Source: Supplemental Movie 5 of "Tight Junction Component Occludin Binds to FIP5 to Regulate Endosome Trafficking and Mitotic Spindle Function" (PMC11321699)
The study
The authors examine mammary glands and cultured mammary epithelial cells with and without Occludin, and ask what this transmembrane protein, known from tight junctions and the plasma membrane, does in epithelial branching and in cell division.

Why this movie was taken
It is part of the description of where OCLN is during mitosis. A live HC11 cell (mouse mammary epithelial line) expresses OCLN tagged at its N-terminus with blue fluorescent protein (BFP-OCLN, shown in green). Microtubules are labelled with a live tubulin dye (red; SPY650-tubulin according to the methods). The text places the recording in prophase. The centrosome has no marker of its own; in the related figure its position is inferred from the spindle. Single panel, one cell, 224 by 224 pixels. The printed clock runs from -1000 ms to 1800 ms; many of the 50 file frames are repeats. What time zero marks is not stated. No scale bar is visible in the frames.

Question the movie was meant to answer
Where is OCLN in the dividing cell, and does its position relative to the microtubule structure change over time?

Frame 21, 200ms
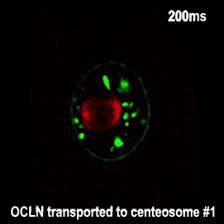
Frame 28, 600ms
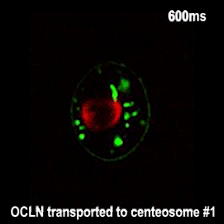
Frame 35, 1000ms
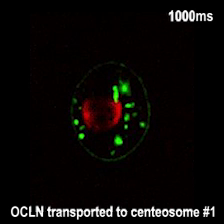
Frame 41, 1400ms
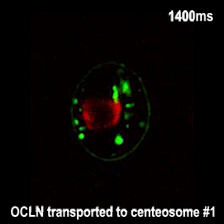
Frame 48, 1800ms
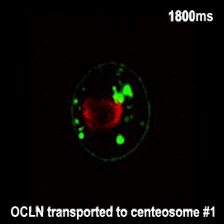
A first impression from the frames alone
A larger OCLN mass forms at the docking site within about 400 ms, with a new lobe and a bridge to the neighbour. Seen: the carrier's front broadens and gains a second lobe. A faint bridge to the diffuse body at 1600 ms becomes bright, continuous signal at 1800 ms, and both partners brighten. Inference: this could be clustering or fusion of membrane carriers at a hub, or arrival of material from outside the plane. Since neither partner is depleted, simple transfer between them does not explain it. The movie ends as the event develops, so its outcome is unknown.

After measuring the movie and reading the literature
Occludin spots gather beside a spindle pole
In one cell, over the last 0.4 seconds, a new bright Occludin spot appears between two older spots at the edge of the spindle and touches both; material entering the imaged plane is the simplest reading, but neither that nor fusion could be tested.

This rests on one event in one cell, seen in three distinct images, and its cause could not be tested: there is no depth, no centrosome marker and no mixing assay.

A mitotic cell carries bright Occludin bodies around its spindle. One moves to the spindle's shoulder and parks by 600-800 ms. Between 1400 and 1800 ms a site beside it, almost empty in 13 of 13 earlier images, fills from 821 to 12366 grey units, and the hub gains 50%. This is the largest local gain in the movie. Other spots and the membrane stay steady, so a coding or whole-field focus artefact is unlikely.

Two statements need correcting. Only one of the two partners brightens; the carrier ends slightly weaker. The neighbour's 42% rise is matched by a 45% rise before the carrier set off, so it is not evidence of a docking effect. The first reader also missed a row of bodies below the dock that fades by 76% from 1000 to 1800 ms.

No in-plane donor was found. The carrier's own movement earlier gives paired gains and losses in the same search, but the lobe's gain of 11.6k has no single loss above 3.7k at that time. Entry of a body into the imaged plane is the simplest account, at about 60%. Against it, the 19% rise in total green is the only one of its size in 32 two-step intervals from two movies, so such entries are not routine. Local tilt of stacked bodies is a close rival.

Fusion is untested. Spot edges are sharp, yet no dark gap separates the lobes, so the bodies do touch closely. A dip between them remains and three lobes stay visible. In Movie 6, the one comparable recording, bodies join and part at a spindle-end hub and total green is steady; it does not repeat the event (0 of 1).

The paper reports Occludin bodies moving toward and congregating at the centrosome, and its Figure 4D shows this cell only to 800 ms. Figures 3, 5, 7, S4 and S7 do not show the late event. The live blobs look coarser than fixed eGFP-Occludin, so over-expression aggregates remain possible.

Clustering of endosomes at poles in prophase is known. What is left as new is a single sub-second joining of Occludin bodies. A fast z-stack with a centrosome marker, plus photoactivation of one body, would separate passage through the plane, tethering and fusion.

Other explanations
1. Fusion or mixing at a hub: about 15%. For: close contact, no dark gap. Against: a dip remains (178 between 254 and 255), three lobes stay visible, and fusion alone would not raise total signal. Movie 6 bodies join and part (1 cell). Not tested.

2. Local tilt or refocusing of bodies already stacked in depth, without gathering: about 17%. For: the neighbour swings by 45% before docking, and the right row fades first. Against: the lobe site was empty in 13 of 13 earlier images. Only a z-stack separates this from the best reading.

3. In-plane transfer from the right-hand row: about 6%. For: its 1000-1800 ms loss (14.5k) is near the hub gain (18.7k). Against: most of the loss comes before the rise, and no track is seen.

4. Encoding, contrast or repeated-frame artefact: about 2%. Against: two true image steps, with spots elsewhere stable.

5. Over-expressed BFP-OCLN aggregates in place of normal endosomes: a question of identity that can hold with any of these. eGFP-OCLN in fixed cells is a fine cloud. Not tested.

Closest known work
Nearest, opened: PMC6163544. RAB5 endosomes cluster around spindle poles in late G2/prophase, and raised RAB5 promotes homotypic endosome fusion. Same: endosomes gathering at poles. Left as new: an OCLN body, one event, joining in 0.4 s.

PMC11321699 (source, passages read): OCLN bodies move to and congregate at the centrosome; the late event is not described.

PMC12852427 (opened): large mitotic Rab11/transferrin-containing bodies grow while their number falls, read as able to fuse. Differs: AnxA2, cell periphery, minutes.

PMC8933627 (opened): recycling-endosome puncta with acentrosomal PACT combine, in pre-abscission.

PMC6890460 (opened): OCLN with NuMA at spindle poles; no endosome joining in passages read.

PMC9359993 and PMC4244031 (abstracts only): endosome kiss-and-run outside mitosis; occludin endocytosis and recycling.

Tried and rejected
- Whole-field focus or gain change: not supported; spot sharpness and membrane are steady.
- Neighbour sharpening into focus: this measure went against simple refocusing (0.58 > 0.47), but it is confounded because the lobe enters the box.
- A matching in-plane donor in the last 400 ms: none found; the same search finds the carrier's own movement.
- Blur alone as the cause of the bridge: weakened, since edges are sharp; close contact is more likely.
- Neighbour brightening as a docking effect: rejected, same swing before docking.
- Movie 6 as a repeat: rejected; its hub gains (9.3k, 9.0k) have nearby losses (7.9k, 6.4k) and its total is steady. Its hub signal still drifts 45-63k over 4 s.
- Ellipse fit of the cell outline: unstable, unused.

